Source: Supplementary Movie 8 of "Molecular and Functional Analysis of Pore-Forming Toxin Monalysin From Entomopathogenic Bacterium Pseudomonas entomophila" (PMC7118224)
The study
The authors purify the toxin Monalysin from the insect-pathogenic bacterium P. entomophila, convert the pro-form to the active form with trypsin, and examine its toxicity, its electrical activity in artificial membranes, and its structure and dynamics by high-speed atomic force microscopy (HS-AFM).

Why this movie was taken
It is the real-time HS-AFM view of a membrane given the active toxin. There are no cells and no fluorescence. An artificial lipid membrane (DOPC/DOPS/biotin-cap-DOPE, 7:2:1) lies on a PDMS surface in buffer. Colour shows height (scale 0–12 nm, brighter is higher): dark areas are bare PDMS, slightly brighter areas are lipid membrane. A drop of active-Monalysin is injected at 0 s (final 0.015 mg/mL); the label "+Active-form" appears in the frames. Single panel, 150 × 150 nm, 80 × 80 pixels, 250 ms per image, played at 20 frames/s; clock in seconds, last frame 119.75 s. The movie opens with a title card.

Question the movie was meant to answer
What, if anything, happens on the membrane and the surrounding surface after active-Monalysin is added, where, and when?

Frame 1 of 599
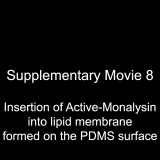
The system is a pore-forming toxin meeting a bare lipid membrane. Monalysin is a secreted toxin that helps P. entomophila damage the insect gut. It belongs to the β-barrel pore-formers and lacks an obvious receptor-binding domain. In earlier structural work, the pro-form was a doughnut of two nonameric discs stacked face to face, with the membrane-spanning segments tucked inside. Protease cleavage near the N-terminus, here by trypsin, is thought to free those segments, so that a disc can expose them and drive a β-barrel through the bilayer, leaking ions and killing the cell.

This experiment strips away the cell: the DOPC/DOPS/biotin-cap-DOPE membrane has no protein receptors, so any toxin that settles there needs only lipid. Bare PDMS alongside is a built-in comparison, separating a preference for membrane from general surface sticking. HS-AFM reads height, so it can show particles arriving, moving, assembling or changing how far they protrude, but a lower particle alone would not prove an open, conducting pore.

Only the title card is visible now, so the state of membrane and toxin is unknown. "Insertion" in the title is the authors' interpretation, still to be tested against the images.

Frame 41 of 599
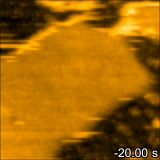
The membrane is at rest, 20 s before active-Monalysin arrives. A continuous lipid sheet spans the middle of the field and stands clearly above the bare PDMS around it. Its surface is even, with no rings, pits or stable particles, as expected of a protein-free bilayer. DOPC and DOPS have unsaturated tails that keep such bilayers fluid at room temperature, so individual lipids probably diffuse too fast to be resolved.

The free edge is less settled. Short raised streaks, one or two scan lines long, appear along it, probably where loosely held lipid moves or is nudged by the tip. Along the upper side the edge is taller, and a neighbouring patch is higher still; these may be curled or stacked membrane, or a flattened vesicle.

The PDMS already carries low bumps, perhaps lipid remnants or surface roughness. Since no toxin is present, neither these bumps nor the edge streaks should later be counted as Monalysin without a clear change.

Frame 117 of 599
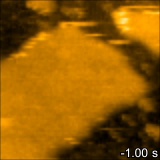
The membrane is remodelling its edges before any toxin arrives, while its interior stays intact. The main sheet and its taller neighbour still touched at a short, unsteady contact 11.5 s before injection. By 11.25 s before, they had parted, and a PDMS-floored gap has persisted since. The field drifts, but drift moves both pieces together and cannot open a gap between them.

The sheet's corner there has become smoother, and a long strip beyond the upper edge had drawn into a rounder patch by about 7 s before injection. Both fit line tension, the energetic cost of exposed bilayer edge, which favours shorter, rounder borders in a fluid membrane; tip forces may have helped break the contact. The clean separation makes the taller neighbour more likely a distinct lipid patch or flattened vesicle than a curl of this sheet.

The sheet shows no rings or holes. It does carry one low rise, well away from the remodelling corner, which keeps its place relative to the outline whenever drift brings it into view. Since no toxin is present, this rise is probably substrate relief or a fixed lipid irregularity, so neither it nor edge movement should later be counted as Monalysin.

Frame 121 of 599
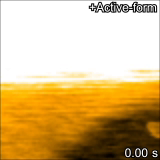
Active-Monalysin has just entered the buffer, but the membrane shows no response to it yet. Up to 0.25 s before injection the sheet kept its shape, its even interior and its flickering edge, so the toxin meets an intact bilayer.

At 0 s the apparent height exceeds the scale across membrane and PDMS alike. That is the injected drop disturbing the cantilever, not a coat of toxin, because the signal falls back within the same image to show the sheet, its lower border and a small lipid patch on the PDMS. At least that part of the bilayer survived the injection; the rest cannot be judged here.

No rings or particles are recognisable, though the residual streaking could hide small ones. Delivery probably sets the pace now: protein complexes this large diffuse slowly, so flow must carry them close before they diffuse the last micrometres to the lipid. Any delay before binding would therefore include transport as well as the toxin's own membrane chemistry.

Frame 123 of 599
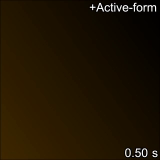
The membrane and toxin are out of sight in this interval, so the bilayer's apparent disappearance is not evidence that Monalysin dissolved it. From 0.25 s to 0.50 s the sheet, the small lipid patch and even the PDMS texture are replaced by the same smooth slope. A toxin acting on lipid could not erase the PDMS relief as well, so the tip has most likely lost contact with the surface after the injection.

Beneath it, the bilayer probably persists, since its lower part was still there at 0 s, and active-Monalysin is presumably being carried and diffusing toward it. Toxin could already be binding unseen, or even binding undisturbed by tapping. The first particles to appear once contact returns may therefore have landed earlier, which limits how precisely the onset of binding can be timed. Any change in the membrane's outline across this gap could equally come from injection flow or drift.

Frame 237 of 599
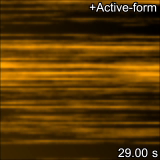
Active-Monalysin has now had about half a minute to reach the lipid, but any binding remains hidden. The featureless slope persists through 24.25 s, so neither bilayer nor PDMS is being sensed. By 29.00 s abrupt height changes return as bands running along whole scan lines, crossing the field without any membrane edge, gap or ring. Because they ignore the earlier boundary between lipid and PDMS, they most likely mark the tip re-engaging unstably. Loose lipid or toxin dragged by the tip could contribute, but nothing here identifies either.

The wait matters for the toxin's kinetics. A complex of several hundred kilodaltons should diffuse a few tens of micrometres in this time, so, if the drop mixed well, some Monalysin has probably already met the surface. Particles seen on the first clear image would therefore show up to about 30 s of accumulation, and even assembly, rather than the start of binding.

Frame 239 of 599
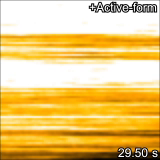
Whatever active-Monalysin has done to the lipid by now still cannot be read, because the surface is only just being found again. At 29.25 s a rounded, raised area, some 40 nm across where it leaves the field, holds together over many neighbouring scan lines, with a fainter hint of it at 29.00 s. It may be the first real relief to return. It is much broader than a single Monalysin disc, roughly 10–15 nm wide, so a lipid patch is a better guess than a toxin particle. At 29.50 s an off-scale band covers its place, so it can be neither confirmed nor identified.

At 29.50 s the apparent height exceeds 12 nm over much of the field. Toxin binding cannot explain this: the level jumps between adjacent scan lines, about 3 ms apart, and across the whole width. Neither a protein layer nor a bilayer could form and vanish that way, so the tip's approach is the likely cause. Binding, insertion and membrane loss all remain untested.

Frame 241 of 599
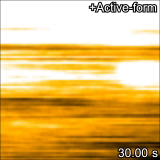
A raised object on the surface is becoming believable, probably lipid rather than a single Monalysin complex, although toxin binding still cannot be judged. At 29.75 s and 30.00 s, a blunt-ended rise holds nearly the same place at the margin of the field, about 40 nm long before it leaves view and 20–27 nm wide. It lies where a rise was already seen at 29.25 s, before the off-scale band covered that place. Tip instability alone should not redraw one local boundary at the same spot.

It is too broad for one disc, so a membrane edge, stacked lipid or a flattened vesicle fits better; clustered toxin remains possible. Its apparent growth by 30.00 s is not evidence of toxin accumulating, because the baseline around it rose too. Elsewhere, line-wide bands still hide the boundary between bilayer and PDMS, and no rings are resolved.

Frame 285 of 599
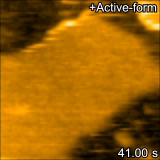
The bilayer has survived more than 40 s after active-Monalysin was injected, and it shows no new stable assembly. As tip contact recovers, tall objects above 12 nm, some 40–60 nm or more across, crowd the surface from about 32.75 s, supporting the earlier reading of real relief. They are far larger than single toxin complexes and are probably lipid aggregates or vesicles. The sheet comes into view next to them from 36.25–36.50 s, as the scene shifts toward the earlier field, and the tall objects leave by about 38 s, so their loss is not a toxin effect.

By 37.75 s most of the sheet is visible, with its familiar outline, and at 41.00 s its interior has no rings, pits or holes. The one low rise on it stands where a similar rise stood before injection, so it is not evidence of binding. The toxin is therefore not dissolving lipid like a detergent. The accumulation that the first clear image might have revealed has not appeared: binding may be slow or sparse, or bound complexes may diffuse across this fluid membrane too fast to resolve.

The streaked upper edge also existed before injection. A lump about 17 nm wide on the PDMS is close to disc size, but could equally be a lipid remnant.

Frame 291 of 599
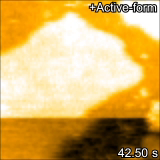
The bilayer stays intact 42 s after Monalysin's arrival, still with no resolvable rings, pits or lasting particles up to 42.25 s. At 42.50 s the sheet and PDMS rise together by several nanometres, then drop back across one scan line. A toxin coat could not appear on both surfaces and end that abruptly, so this is a shift in the height baseline, probably from readjusting the tip.

Within the raised part the sheet's upper border is smooth, without its usual streaks. If the tip is pressing more lightly there, this supports the idea that tapping was nudging loose edge lipid. A few small dots also show on the PDMS beside the sheet's corner; they could be toxin or lipid remnants, and one image cannot decide.

The disc-sized lump on the PDMS vanished between 41.00 and 41.25 s with little drift, so it was weakly attached and either came off or was swept away. The taller object at the margin from 41.50 s need not be a new arrival, because the whole scene shifted enough to bring it into view.

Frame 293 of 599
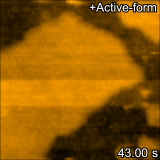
The sheet still shows no sign of Monalysin assembling on it. By 43.00 s its interior remains even, without rings, pits or lasting particles, and its outline has barely moved. The height offset has gone, and the sheet again stands clearly above the PDMS, confirming that the rise at 42.50 s was a baseline shift. The smaller steps that follow cross membrane and PDMS together, so they are not protein layers either.

The sheet's border stays mostly smooth after the baseline returns. Gentler tapping that persisted through the readjustment would fit, though the loose edge lipid may also have settled.

One small object on the PDMS, roughly 10 nm from the sheet near its corner, keeps its place in all three images and is therefore real. About 9 nm wide but changing in apparent shape, it could be a single Monalysin complex or a lipid remnant. A fainter one further up may also persist. If they are toxin, they have stuck to the PDMS, which is not membrane insertion.

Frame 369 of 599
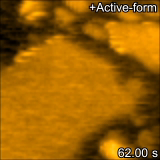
Material is collecting on the PDMS beside the bilayer, while the sheet interior remains intact and unchanged through 62.00 s. Small lumps and streaks come and go next to the sheet's lower flank between 49.75 and 51.75 s, and at 52.00 s a tall object, over 20 nm wide, appears there and stays. It is too broad for one disc, so it is probably a vesicle, lipid fragment or toxin cluster. Its first image coincides with a height jump and noisier contact, so the tip may have brought it, but its later persistence makes it real. Lower patches gather around the sheet too, though drift brought some into view, and by 60.75 s a rounded patch abuts one flank. A lump touching the apex at 46.25 s was gone by 46.75 s, so some attachments are weak.

Raised spots also line the sheet's upper border again, forming short rows at 54.75 s and at 58.75–62.00 s. Exposed bilayer rim has strained, loosely packed lipid that could ease the entry of amphipathic toxin segments. Here, however, similar streaks preceded injection, vanished with the height adjustment at 42.50 s, and returned within seconds of the one at 52.00 s. That timing points to tapping that disturbs soft edge lipid more than to Monalysin lining the rim.

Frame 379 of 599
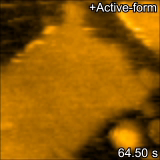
Small neighbouring patches are remodelling around the bilayer while its interior stays even, with no lasting ring, pit or hole. At 64.00 s a nub sits on the sheet's apex, and by 64.50 s a strip about 18 nm wide, at the sheet's own height, spans the gap beyond it. Allowing for drift, it lies near a small patch that was separate from the apex at 62.00 s, so lipid may have touched and fused there, as line tension favours. A single image cannot show whether the bridge will last.

Another patch, between sheet and taller neighbour, is gone by 63.25 s and was either lost or absorbed. On the opposite flank, a disc-sized rounded patch keeps abutting the sheet, partly set off by a faint groove. It could be lipid or clustered toxin.

The rows of edge spots persist but rearrange between images and still favour the same-facing borders. Monalysin hopping on and off the rim, mobile lipid and tip overshoot all remain possible, and firmly anchored toxin looks less likely.

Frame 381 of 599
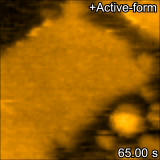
The bilayer has kept its new connection, and rounded patches now lie along its flanks while its interior remains even, without rings or holes. The bridge at the apex persists at 64.75 and 65.00 s, which strengthens the case for lipid continuity, though touching pieces could look the same.

Several patches are similar in size, about 15 nm across, and stand near or slightly below sheet height. One still abuts the sheet across a faint groove, and others sit apart on the PDMS. That repeated size makes single Monalysin discs, slightly broadened by the tip, more plausible, but small lipid islands remain possible because no central pore is resolved. The lowest patches are not new arrivals: the scene shifted roughly 15 nm between 64.50 and 64.75 s and brought them into view.

The tall object has a lower shelf on one side, suggesting stacked lipid or a cluster rather than one disc. Rim spots still rearrange between images, so stable anchoring there remains unproven.

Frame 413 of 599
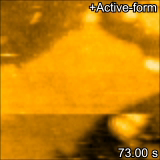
Tall material arrives beside the bilayer in two abrupt steps, making Monalysin a stronger candidate, while the sheet interior stays unchanged, without rings or holes. The tall PDMS object keeps its lower shelf through 70.75 s. In the next image, at 71.00 s, a second tall lobe stands in the shelf's place, split from the first by a groove, and both lobes remain until 73.00 s. Then, between 72.50 and 72.75 s, a compact tall object appears on the sheet's flank, exactly where a low rounded patch had been abutting it.

The sheet and PDMS keep their heights at both moments, so these are local events rather than baseline shifts. The single flank object beside the two-lobed one also argues against a double tip making the pair. A toxin complex landing on a small lipid island would fit both steps, as would a docking vesicle, a stacking lipid fragment or material dropped by the tip. A small patch nearby had left the PDMS by 66.25 s, so some material is still weakly held.

At 73.00 s most of the image jumps in height and position, which probably explains the cut-off lobe. The flank object survives the jump, but the rim spots do not, as at 42.50 s, so they were probably tip-disturbed lipid. A small spot at the apex stands slightly above the sheet and could be toxin or soft lipid compressed less by lighter tapping.

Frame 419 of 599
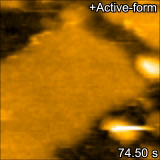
The flank of the bilayer keeps its tall object, while the interior still offers no convincing bound Monalysin. That object, which landed at 72.75 s, stays at its site through 74.50 s. It looks lower at 73.25–73.75 s and tall again by 74.25 s, and these changes follow the height jumps and sideways shifts, so they report tapping and framing rather than release and rebinding.

A low spot inside the sheet stands out at 73.25–74.00 s, with a shallow dimple beside it. It occupies the same place relative to the sheet's outline as the low rise present before injection, so it is probably substrate relief or a fixed lipid irregularity that cleaner contact shows better.

The sheet's rim is smooth at 73.25–73.75 s, but its spots return around 74.00–74.25 s with another height jump. This again tracks imaging conditions, so most of the rows of rim spots were probably tip-disturbed lipid. Rounded patches at the apex and flanks remain during the clean images.

The PDMS aggregate's second lobe is much lower by 73.50 s, and by 74.25 s one elongated object remains. The change follows the jump, so the tip may have removed or moved that material, and the spike at 74.50 s probably marks more being dragged.

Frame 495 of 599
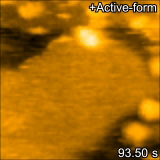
The bilayer's border is now holding tall, compact material at discrete sites, while its interior stays unchanged, with no lasting ring or hole. An object appears at the sheet's apex in a single image, between 75.50 and 75.75 s, where only a lower lipid neck lay, and it stays through 93.50 s. At half its height it is about 16 nm across, near the size of one Monalysin disc broadened by the tip. By 92.25 s another rounded object sits against the lower flank, where little stood at 90.25 s, and it remains.

The tall flank object holds from 72.75 until 88.50 s and is missing at 88.75 s, leaving spots about 12 nm wide. This is not clear evidence of release, because the tip changed at that moment: until 90.75 s the apex object and the PDMS aggregate are both doubled along the same direction, and a dim fringe follows the sheet's lower edge. The tip may have carried the object off. At 91.00 s the doubling ends just as a tall object appears on the PDMS near the apex. It stays until 93.25 s and is only a low patch by 93.50 s, so it may have been tip-borne material, loosely deposited.

Lasting attachment at the rim fits toxin clustering where lipid packing is disrupted, but lipid vesicles could also dock there, and no pore is resolved.

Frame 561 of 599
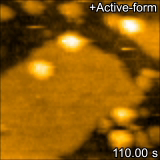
The membrane now carries its strongest Monalysin candidate: material attached to the sheet itself, not just beside it. A streak crosses the border at 106.75 s, and by 107.00 s a compact, tall object stands there, where flat lipid lay before. Relative to the apex object it slides about 11 nm in the next 1.25 s but only about 4 nm more by 110.00 s, when it lies wholly inside the sheet. That fits a toxin complex or small cluster binding, sliding in fluid lipid and then being held. A docked vesicle or a nudge from the tip could do the same, and without a resolved pore, insertion is unproven.

Attachment elsewhere is dynamic. Another tall object joins the neighbouring patch's edge between 103.25 and 103.50 s and stays. The tall object that had come to the sheet's far flank is still present at 106.75 s and gone by 107.00 s, leaving low patches. The streak at the opposite border was scanned before that flank object in the same image, so the two are probably separate particles, though carriage by the tip cannot be excluded. The apex object persists, and the surrounding bilayer shows no rings or holes.

Several objects double along the same direction from 93.75 to 97.50 s and from 99.75 to 104.50 s, then look single, so those paired lobes are probably tip copies.

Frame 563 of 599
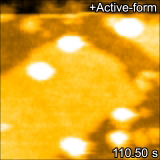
The bilayer's rim gains another candidate for Monalysin attachment. By 110.50 s a compact object, apparently about 25 nm across, straddles the sheet's lower border, where the edge was clean at 110.00 and 110.25 s. The simultaneous height jump across membrane and PDMS is a baseline shift: it exaggerates the objects' height and width but cannot create one locally. A toxin cluster or lipid vesicle may have landed from solution or slid in from just outside view. The tip may also have dropped it, and one image cannot show whether it will stay.

The object on the sheet and the one at the apex keep their spacing over 0.5 s, so the earlier slide into the sheet does not reflect continuous free diffusion. Low, roughly disc-sized material on the PDMS is more mobile: a patch lies between the sheet's edge and the tall flank objects at 110.00 s but is gone at 110.25 s, when a smeared one appears on their far side. The same patch may be hopping through weak adhesion, tip pushing, or both. The bilayer interior shows no ring or hole.

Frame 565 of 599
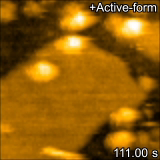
Material at the bilayer's rim is laterally mobile, while material on the sheet stays put. The compact object on the lower border survives into 110.75 s. At 111.00 s that stretch of edge is clean, and a slanted streak reaches from near the old site into the adjoining sheet. The object probably moved sideways while it was being scanned, by its own diffusion or pushed by the tip, so it was not yet firmly anchored; whether it has left the membrane cannot be told from this image. The objects on the sheet and at its apex keep their spacing, as stably bound toxin or a docked vesicle could.

A tall object appears on the PDMS just beyond the apex by 110.75 s, where only a faint low spot lay 0.25 s before, and it remains at 111.00 s. It may have come from solution or off the tip, so arrival is not membrane-specific.

With the baseline restored, several objects show the same off-centre peak and broad skirt. That is probably the tip's own shape, so their true widths are smaller and closer to single Monalysin complexes than the full outlines imply. The bilayer interior shows no ring or hole.

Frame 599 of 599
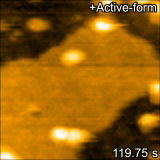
The sheet ends the movie carrying stable attached material, the best evidence here that active-Monalysin binds this lipid. By 111.25 s a compact object, probably the one that streaked away from the lower border, stands about 30 nm from that site, inside the sheet, and it stays. Between 113.50 and 113.75 s a second lobe appears beside it, on the side toward the border, in one image. The pair then holds to 119.75 s, with peaks about 12 nm apart, close to one disc width. Other objects look single, so this is probably a second particle joining the first rather than a tip copy.

The object well inside the upper border and the apex object stay about 41 nm apart from 113.75 s on, so neither is diffusing freely, as inserted, clustered or substrate-pinned toxin might behave. At half height the object on the sheet is about 12–14 nm across, near the size of one tip-broadened disc. The flank object shifts roughly 8 nm along the edge between 115.25 and 116.75 s, so rim attachment can be mobile. More tall material joins near the neighbouring patch at 111.50 s and on the PDMS, so attachment is not confined to this sheet.

The low rise with a shallow dimple inside the sheet was there before injection, so it is neither a toxin nor a pore made by one. The bilayer is otherwise intact two minutes after injection. Without a resolved pore, binding is supported but insertion remains unproven.

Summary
Monalysin is thought to kill cells by exposing membrane-spanning segments after protease cleavage and forming a β-barrel pore; in earlier work it gave stepwise currents in planar lipid bilayers [PMC3182943]. Here pre-cleaved toxin meets a protein-free bilayer, so any attachment needs only lipid or PDMS. Before injection the sheet was remodelling its edges, parting from a neighbouring patch about 11.5 s before toxin, and already carried one low rise. From 0.25 to about 32 s the surface was unreadable. At 37.5–43 s the bilayer was intact, with nothing new on it. A tall object appeared on PDMS at 52.00 s, and by 64.25–64.50 s a lipid bridge had probably formed at the sheet's apex. Tall objects then arrived abruptly: a second lobe on the PDMS object at 71.00 s, one on the sheet's flank at 72.75 s, one at the apex at 75.75 s, and one at the border at 107.00 s that slid into the sheet. Another moved from the lower border into the sheet at 110.50–111.25 s and gained a partner at 113.75 s. The bilayer never dissolved or visibly perforated.

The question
The movie answers it partly. After active-Monalysin was added, compact, tall objects gathered first on PDMS (frame 369), then at the lipid rim (frames 413 and 495), then on the sheet itself (frames 561–599). Comparing frame 293 (43.00 s), with no tall object on the sheet, and frame 599 (119.75 s), with several, shows the change most clearly. Their half-height size of about 12–16 nm suits single, tip-broadened toxin complexes. In the same study's close-up movie of toxin on this membrane, one particle measures about 10 by 13 nm and averaging brings out a shallow central dip, so the identification is plausible. This supports toxin binding to lipid. It does not show insertion: no pore, ring or ion leak is resolved here, and vesicles or lipid debris could look similar. Membrane specificity is also unproven, because PDMS collected material too. The rim streaks preceded injection and came and went with height adjustments, so they are not evidence of toxin. Binding onset is uncertain because the surface was lost for half a minute.

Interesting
First, lasting attachment began at the rim (72.75–75.75 s), about 30 s before the clear object on the sheet. Loosely packed edge lipid may ease Monalysin's entry, and in the study's liposome-rupture movie compact particles also lie along the rim of flattened lipid. Confidence is moderate, because the tip disturbs edges and the numbers are small. Repeated movies with buffer, pro-form and active toxin, counting arrivals per length of rim and area of sheet, would test this.

Second, two objects entered the sheet from its border and then stopped. One slid about 11 nm within 1.25 s of landing, then slowed and kept about 41 nm from the apex object. They may have bound loosely and then become anchored by insertion, clustering or the substrate. I am confident of the late stability, but not its cause. Tracking at several tapping forces, with an insertion-defective mutant, could separate these.

Third, the late two-lobed object formed when a second lobe joined a single one at 113.75 s, with peaks about 12 nm apart, near one disc width, so neighbouring complexes may associate. Confidence is moderate, because a single joining event was seen. Finer scans with a fresh tip, and pair-spacing statistics over many objects, would help.

